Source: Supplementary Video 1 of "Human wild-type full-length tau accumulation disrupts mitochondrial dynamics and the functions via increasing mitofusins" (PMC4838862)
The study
The authors overexpress human wild-type full-length tau in HEK293 cells and rat hippocampal neurons, and study tau transgenic mice, to test whether and how tau affects mitochondria and cell health.

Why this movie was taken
It is the control for a matching movie of tau-expressing cells. HEK293 cells were transfected with Mito-DsRed2 (red, labels mitochondria) for 23 h, then with the vector pIRES-EGFP, which carries no tau. The main text instead cites these movies for cells stably carrying vector or tau; the red label fits the supplement. No EGFP is evident in the first and last frames. Their blue layer looks like transmitted light, but the paper does not say. Single panel, Zeiss 510 confocal, one image every 120 s for 60 min at 23 h and again at 48 h, joined into a 12 s movie, so there should be a long time gap. Many frames are repeats. No clock or scale bar is visible.

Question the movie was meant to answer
How do the mitochondria and the cell processes look and behave over time in cells given the control vector?

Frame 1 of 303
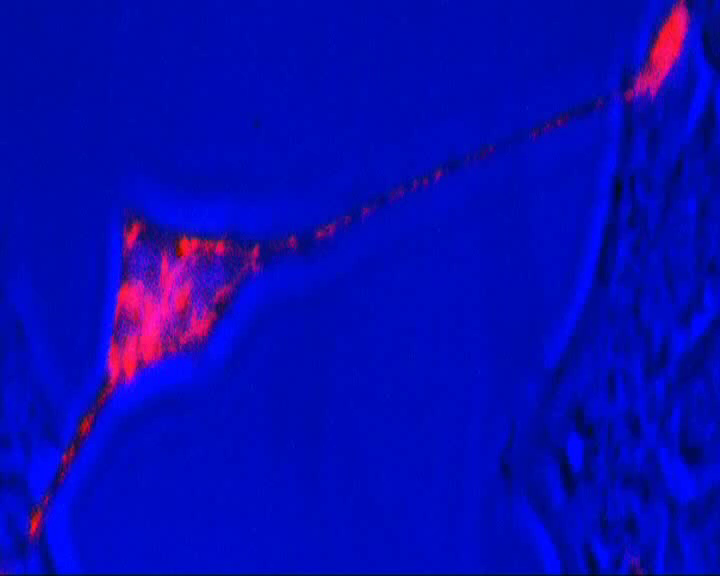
A transfected HEK293 cell spreads between two groups of neighbours and distributes its mitochondria from a broad body into two slender processes. Mito-DsRed2 marks the mitochondrial matrix; the surrounding cells show little or none, as expected if only some took up the plasmid. In cells generally, kinesin and dynein carry mitochondria along microtubules, while fusion and fission set their length and spread. Tau binds microtubules and can disturb this traffic, so this vector control shows how mitochondria and processes behave without added tau.

At the start, the cell looks well attached, its angular body drawn out at the corners as if under tension from its processes. Mitochondria crowd the body, most densely toward the base of the shorter process, and merge into patches where single organelles cannot be resolved. The dimmer areas among them may include the nucleus, but no nuclear outline is clear. Along the long process, mitochondria are strung out as small, separate spots almost to a second, strongly labelled cell or cell part beside the unlabelled group. The process is therefore supplied along most of its length, though one frame cannot show whether these mitochondria are moving or anchored, or whether the two labelled bodies are continuous, perhaps as daughters of one division.

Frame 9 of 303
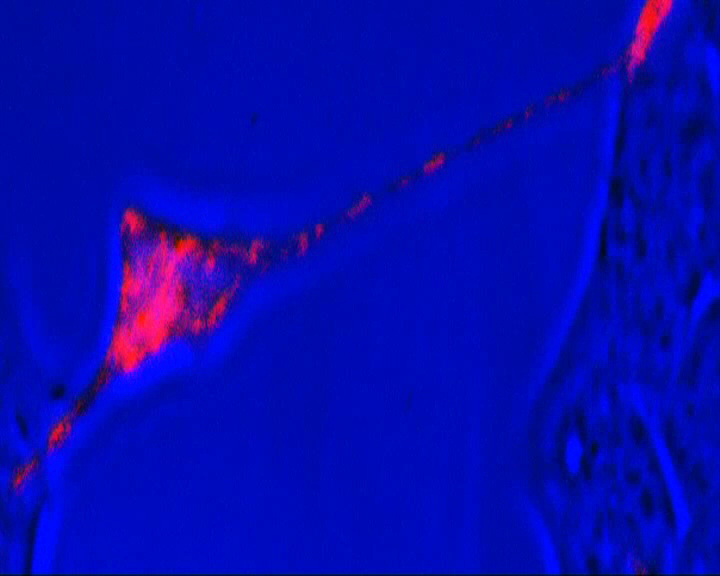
The control cell is rearranging its mitochondria while its processes stay intact and adjust their course. In the long process, the fine string of spots gives way to fewer, larger labelled segments. Two of these appear together at the first change and then stay almost in place at the next, moving only slightly with the process. Mitochondria have therefore probably travelled and then paused or docked, perhaps clustering or fusing. Images two minutes apart cannot track single organelles or separate these possibilities.

In the body, the row along the upper edge breaks up and some mitochondria now lie at the widening base of the long process. Most gather on the side facing the short process, exposing a dimmer region that could be the nucleus. The short process shifts at its far end, its mitochondria now in two groups, while the second labelled body slides along its neighbours' edge and the long process follows. That supports a physical link, though not continuous cytoplasm.

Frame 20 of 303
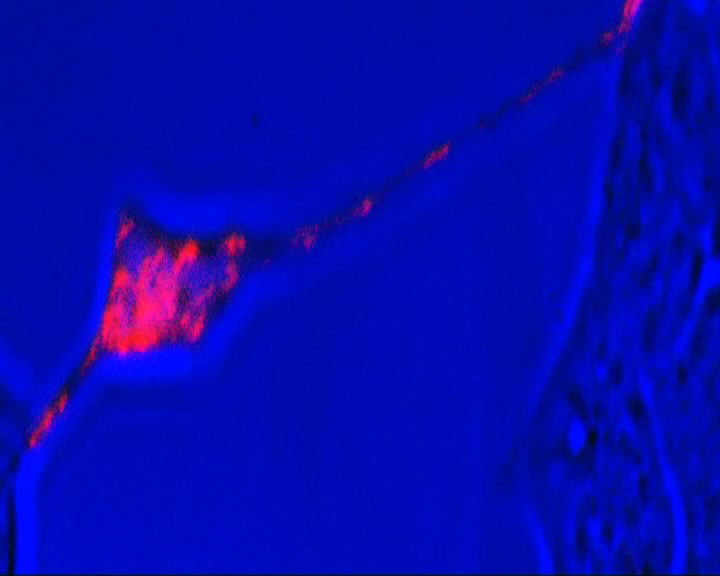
The control cell keeps both processes while redistributing mitochondria within them and reshaping its body. In the short process, the two groups change in order: the nearer one lengthens, the farther one fades, and a single elongated cluster remains, with more signal toward the body. Mitochondria have probably moved bodyward and gathered, although the far group could have left the focal plane or passed beneath the neighbours, whose edge also shifts.

In the long process, two segments hold nearly the same positions through several new images, supporting docking over continuous transport. Near its base, by contrast, scattered mitochondria largely clear and a compact cluster appears at the body's shoulder, probably through local return.

The body's tapered underside flattens into a broader edge lined with mitochondria, as if cortical tension or adhesion is being redistributed. The second labelled body slides farther out of view, yet the long process stays attached, so its movement has not broken the link.

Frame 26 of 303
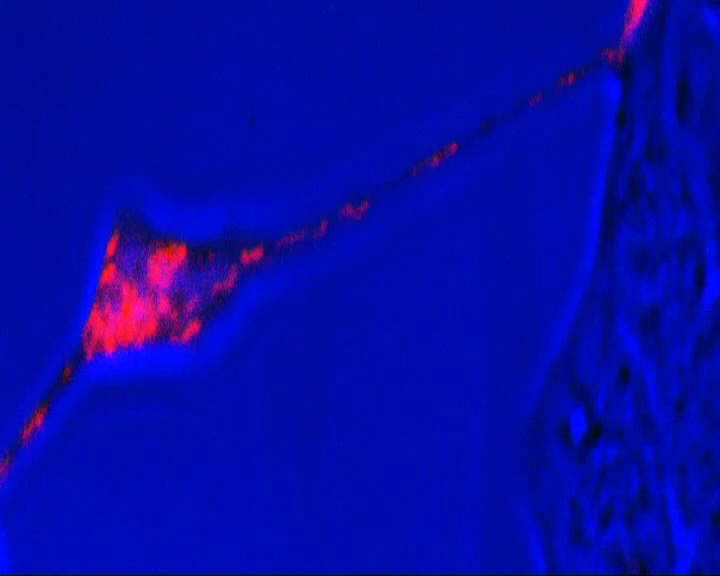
The control cell keeps its short process attached and stocked with mitochondria as the neighbours at that end withdraw. The neighbours' edge leaves view at the first change, while the near corner of the body and the process are drawn the same way, which suggests tension through an adhesive contact. More of the process is exposed, but it now runs out of view, so whether it has also lengthened cannot be told. The single mitochondrial cluster there first thins and stretches, then gives way to a spot near the base, a cluster midway and signal farther out. Separation of clustered mitochondria, with some fresh export, would explain this, as could unmasking of a stretch previously beside or beneath the neighbours.

Traffic at the long process base now reverses: the shoulder cluster shifts into it, and by the second change a string of mitochondria fills the stretch that had largely cleared. The local return was therefore temporary. The midway segment hardly moves, further supporting docking. More of the second labelled body comes back into view, so its sliding is not steadily outward.

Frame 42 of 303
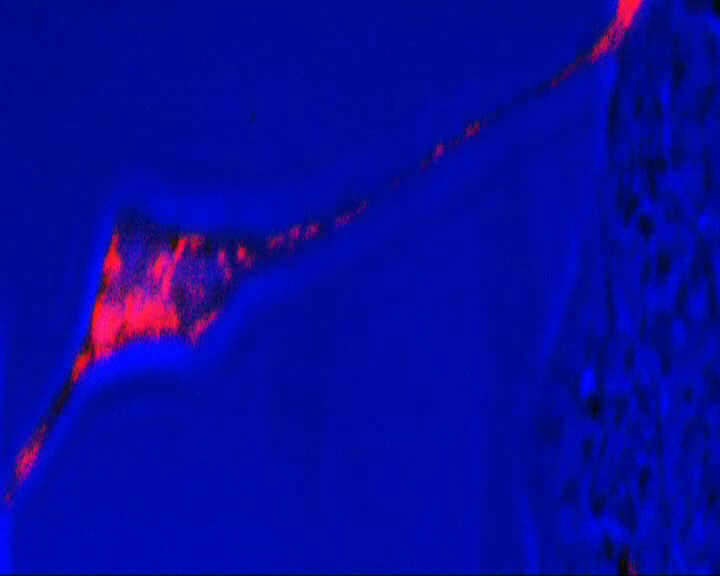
The control cell is breaking up its mitochondrial clusters in the long process while keeping that process supplied. Near the base, mitochondria draw together over the second and third new images, then separate again into a row of small spots. The midway segment, long nearly fixed, edges outward over the first two images, then thins and divides, leaving one smaller group near the old place and another farther out. Docking was therefore lasting but reversible; release of part of the cluster to outward transport, fission or simple spreading could each explain this.

At the far end, more of the second labelled body comes into view, and its mitochondria now taper smoothly into the process. That strengthens the case for shared cytoplasm, without proving it.

The short process reaches its furthest shift toward the withdrawn neighbours over the first two images, then swings back over the rest as the neighbours' bright margin edges into view again. The process and neighbours therefore seem to move together, which further supports an adhesive contact. Mitochondria first fill its base, then lie in a basal and an outer group with a sparse stretch between, suggesting outward traffic. In the body, mitochondria increasingly border a rounded dim region facing the long process, probably the nucleus. The other unlabelled group's margin grows fainter, perhaps because it is flattening.

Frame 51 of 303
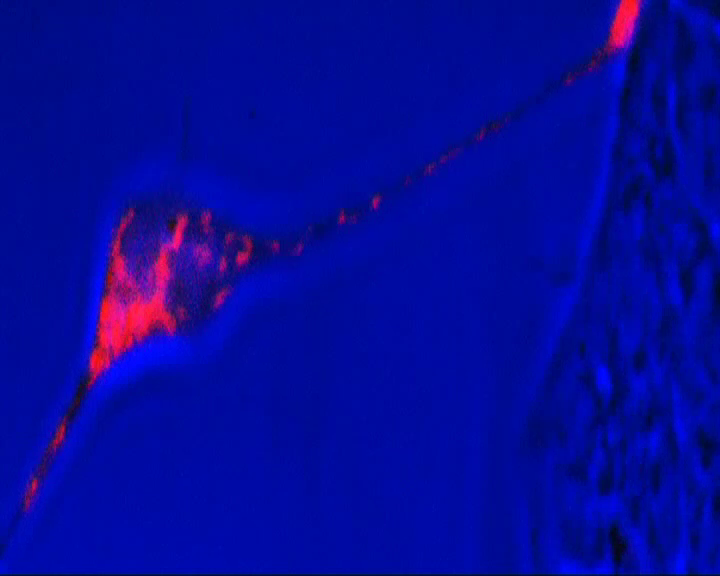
The control cell is rounding up its body while both processes stay extended, so its cortical tension or adhesion is probably being rebalanced. By the last image its angular upper edge has become a dome and the lower corner beside the long process has softened. A fine, unlabelled filament projects from the top, possibly a filopodium or a retraction fibre left as the edge moved.

In the long process, the basal row of mitochondria first gives way to a shoulder cluster and two spots farther out. The cluster then loosens and small mitochondria reappear at the base, another brief local reversal. The two outer spots stay nearly fixed through all three new images. The farther one sits about where a segment was docked in the earliest images, so this part of the process may hold a lasting anchoring site that fills and empties. Meanwhile the midway mitochondria spread into a fine string.

In the short process, the outer group narrows into a slender line and the basal group merges with the body's mass. A mitochondrial ridge now separates two dim regions in the body, making the nuclear assignment less certain. The unlabelled neighbours' margin sharpens and straightens, so it was not steadily flattening.

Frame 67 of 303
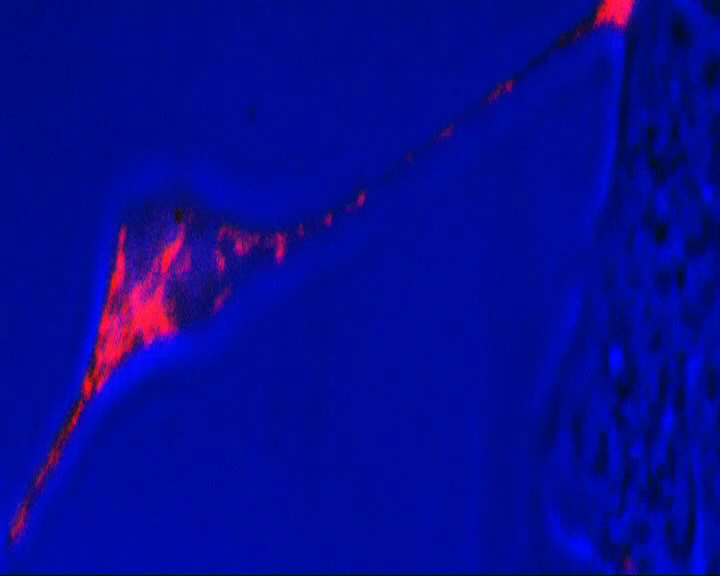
The control cell shifts its body toward the short process and keeps both processes supplied, with its link to the second labelled body unbroken. In the short process, mitochondria fill the gap behind the outer group until they form a nearly continuous line from the body, consistent with net outward traffic. The outer group itself moves out mainly when the body does, so much of its advance is probably carriage by the whole process.

In the long process, new spots appear behind the two docked ones, making a spaced row, and more mitochondria then gather at the base. The docked pair drifts bodyward with its spacing kept, largely at the same step, so it is probably being dragged with the process rather than moving along microtubules. Anchored mitochondria can thus change position without transport. Farther out, the fine string gathers into fewer segments. The second body slides outward again and the process straightens, suggesting it is under tension.

Rounding partly reverses as the body tapers into the long process, and the fine filament on top disappears early. The unlabelled neighbours draw back midway along their margin, leaving a rounded lobe. Faint Mito-DsRed2 signal beneath that lobe has come and gone since the start, possibly from another transfected cell mostly out of view.

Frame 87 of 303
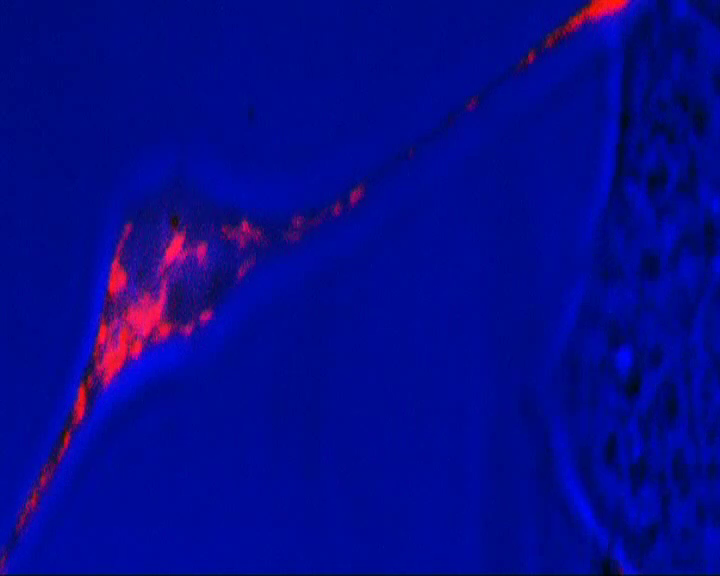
The control cell keeps supplying both processes while mitochondria reach farther along the short one. Its mitochondrial line extends out of view by the third new image and stays nearly continuous, so the outward advance has held. Export, lengthening of the process or both could carry it; the process's own tip is not clearly in view.

In the long process, the outermost basal spot stays docked and a faint spot beyond it scarcely moves, yet the two farther segments advance stepwise toward the second labelled body. The farther one travels more, until it joins the mitochondria in that body's taper. The outer stretch of the process may be elongating between its attachments, although outward transport alone would also fit.

Within the body, mitochondria briefly occupy the upper corner, then withdraw. Small rounded ones appear in the last image along the underside of the dim region, strengthening its identification as the nucleus. That rounding could reflect fission or reorientation, and is not by itself a sign of damage.

The neighbours' lobe draws back along its lower margin while its bulge shifts toward midway, so its edge is reshaping rather than simply retreating.

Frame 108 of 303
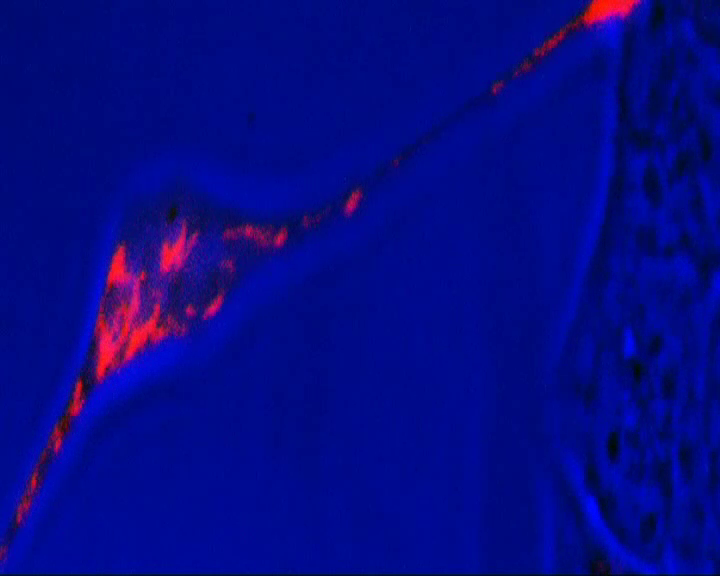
The control cell is reorganising its mitochondria into longer arrays while both processes persist. At the shoulder, scattered mitochondria line up into a nearly continuous strand leading from the body into the long process, probably by alignment along microtubules; fusion is possible but unresolved. The small rounded mitochondria beneath the dim region join into a curved band that follows its margin, then partly separate again. Their rounded look was therefore transient, which argues against lasting damage, and the smooth outline further supports a nucleus. The mass toward the short process also opens into more distinct strands.

In the long process, the outermost basal spot remains docked, while the inner of the two advancing segments moves outward early and then stalls. Mitochondria now form a fine string from there to the second labelled body, so outward movement was limited rather than continuous. The short process stays supplied, although its line is again more segmented. The unlabelled neighbours' midway margin becomes a shallower curve and their lower edge withdraws further, continuing local edge reshaping.

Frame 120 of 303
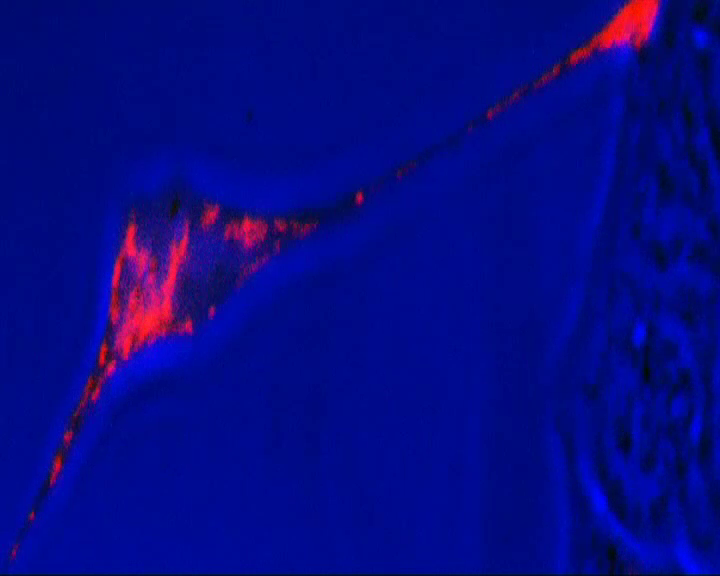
The control cell is shifting its body away from the short process, which is drawn out thinner but keeps its mitochondria. The point where the body narrows into that process moves bodyward, and the process's mitochondrial line becomes sparser toward its outer end. Stretching of the process, some return of mitochondria to the body, or both could explain this.

Within the body, short patches become long strands running from the basal mass toward the upper edge, one bordering the dim region. The band on the opposite side thins and shifts toward the shoulder, so the mitochondria still outline a probable nucleus.

In the long process, the docked segment separates into two spots, briefly part of a row of three. The outer spot stays docked while the inner ones disappear as mitochondria gather at the process base, consistent with fission or unclustering followed by local return. More of the second labelled body enters view, its taper still joined to the process by a mitochondrial string that now reaches further bodyward. The unlabelled neighbours' margin changes little.

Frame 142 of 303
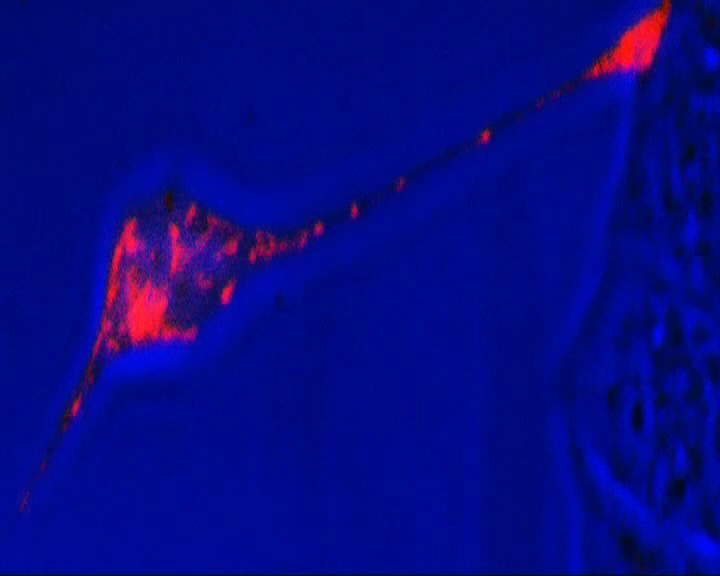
The control cell is exporting mitochondria into its long process while its body rounds up and pulls away from the short process, which holds fewer. The shoulder cluster breaks up, and over successive images its mitochondria advance into a row of spots at the process base, reversing the earlier local return. The long-docked spot beyond them stays put. Farther out, the fine string gathers into one bright spot that then holds its place, probably a new docking site. Between the two, a fainter spot creeps bodyward over most of the images, so mitochondria move in both directions in the same process while others stay anchored. The second labelled body slides further into view along its neighbours' edge, and the process follows intact.

The short process's mitochondrial line thins to a few spots. These shift bodyward, most sharply late in the interval, with their spacing kept and at the same step as the body's near edge withdraws, then partly move out again. The process was therefore probably pulled in with its mitochondria aboard, rather than emptied by transport at that step.

Within the body, the strand beside the dim region first arches over it, then breaks into shorter pieces as the basal mass becomes more compact. The broad taper toward the long process narrows into a distinct neck, consistent with renewed cortical contraction or local loss of adhesion.

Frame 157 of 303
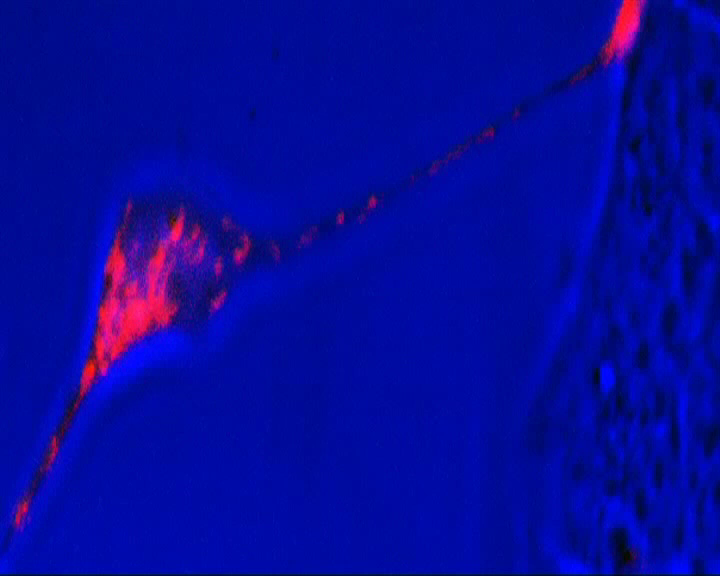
The control cell keeps both processes and the mitochondria in them through the last new images, before the film jumps back to an earlier state. At first, the bright mitochondrial spot midway along the long process shifts bodyward, stretches and becomes compact again, so its docking was temporary. The spot nearer the body stays almost fixed, while mitochondria at the process base form a short row, as export to that base continues.

The short process holds only a few mitochondria, but its outer ones edge away from the body again, so the earlier pulling in is being relaxed. In the body, the compact mass stays on the side facing the short process, and separate mitochondria beside the probable nucleus join into a strand along the margin facing the long process. The second labelled body keeps sliding along its neighbours' edge, and the link stays intact.

The last image is not a later state. Body, processes and neighbours all match the image first shown in frames 55–57, apart from faint compression differences, so the film is repeating itself where the 48 h series would be expected. It gives no evidence about this cell a day later.

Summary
Mitochondria spread from the broad HEK293 cell body into two processes, probably carried along microtubules while the cell edge changes shape. The film holds 50 distinct images. At the stated 2 min each they span 98 min, not 60, so the times below are approximate; if the hour is right, they shrink by about two-fifths. At 0 min the long process holds fine, separate mitochondria (frame 1). Within minutes larger segments form and stay put, until about 16 min (frame 26). By about 30 min the body rounds up (frame 51). By about 42 min mitochondria line the short process almost continuously (frame 67). Around 54 min small rounded mitochondria appear beneath the probable nucleus, then join a curved band by about 68 min (frame 108). Near 90 min mitochondria move out again into the long process while the short one is pulled bodyward with few mitochondria left in it (frame 142).

From frame 157 the film repeats itself: frames 157–224 show again the images of frames 55–122, and frames 225–303 those of frames 76–156. Nothing after frame 156 is new, and no separate 48 h series is visible.

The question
The movie answers this only for one continuous period, presumably at 23 h. There, control mitochondria stay distributed through the body and both processes. They pause, cluster, spread and reverse direction, without lasting collapse around the nucleus (frames 1, 26, 67 and 108). Both processes persist, though they bend, are pulled and vary in mitochondrial content, and the link to the second labelled body never visibly breaks. The matching tau movie, which does not repeat images, shows a different outcome in its one labelled cell: the body ends as a compact ball and mitochondria leave its process. Because this control has no 48 h images, it cannot show that vector cells avoid that late change. Sampling about every 1–2 min cannot give transport speeds or separate fusion from clustering. Without visible EGFP to confirm vector expression, comparison with tau needs many cells and a true 48 h control.

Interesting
1. The long process joins two labelled bodies and carries mitochondria throughout (frames 1–156). It could be a persistent bridge between daughters, a nanotube or one cell's extension. Physical linkage is likely; shared cytoplasm is uncertain. Nanotubes typically hang free above the substrate [PMC5362504], which a focus series could check. Photoactivating mitochondria at one end, with membrane and midbody markers, would test exchange.

2. Mitochondria move in and out at the shoulder while a spot just beyond stays nearly fixed (frames 51–142), close to where a segment was docked at the start. The process base may be a sorting zone with a lasting anchoring site farther out. The pattern is clear, but the mechanism is a guess. In vitro, syntaphilin stalls kinesin- and dynein-driven movement [PMC10011603]; whether HEK293 cells use it is not shown here. Some shifts are carriage by a moving process (frames 67 and 142), so tracking must subtract the process's own motion. Imaging every second with labelled microtubules, then disrupting Miro, TRAK or actin, would separate transport from anchoring.

3. Most mitochondria stay on the side facing the short process, with the probable nucleus toward the long one. In sampled images after the first, that side holds about 60–75% of the body's signal in about 40–60% of its area. This may mark a centrosome-based polarity that biases supply. Confidence in the asymmetry is moderate, in its cause low. Staining DNA and pericentrin across many cells, then displacing the centrosome, would test it.

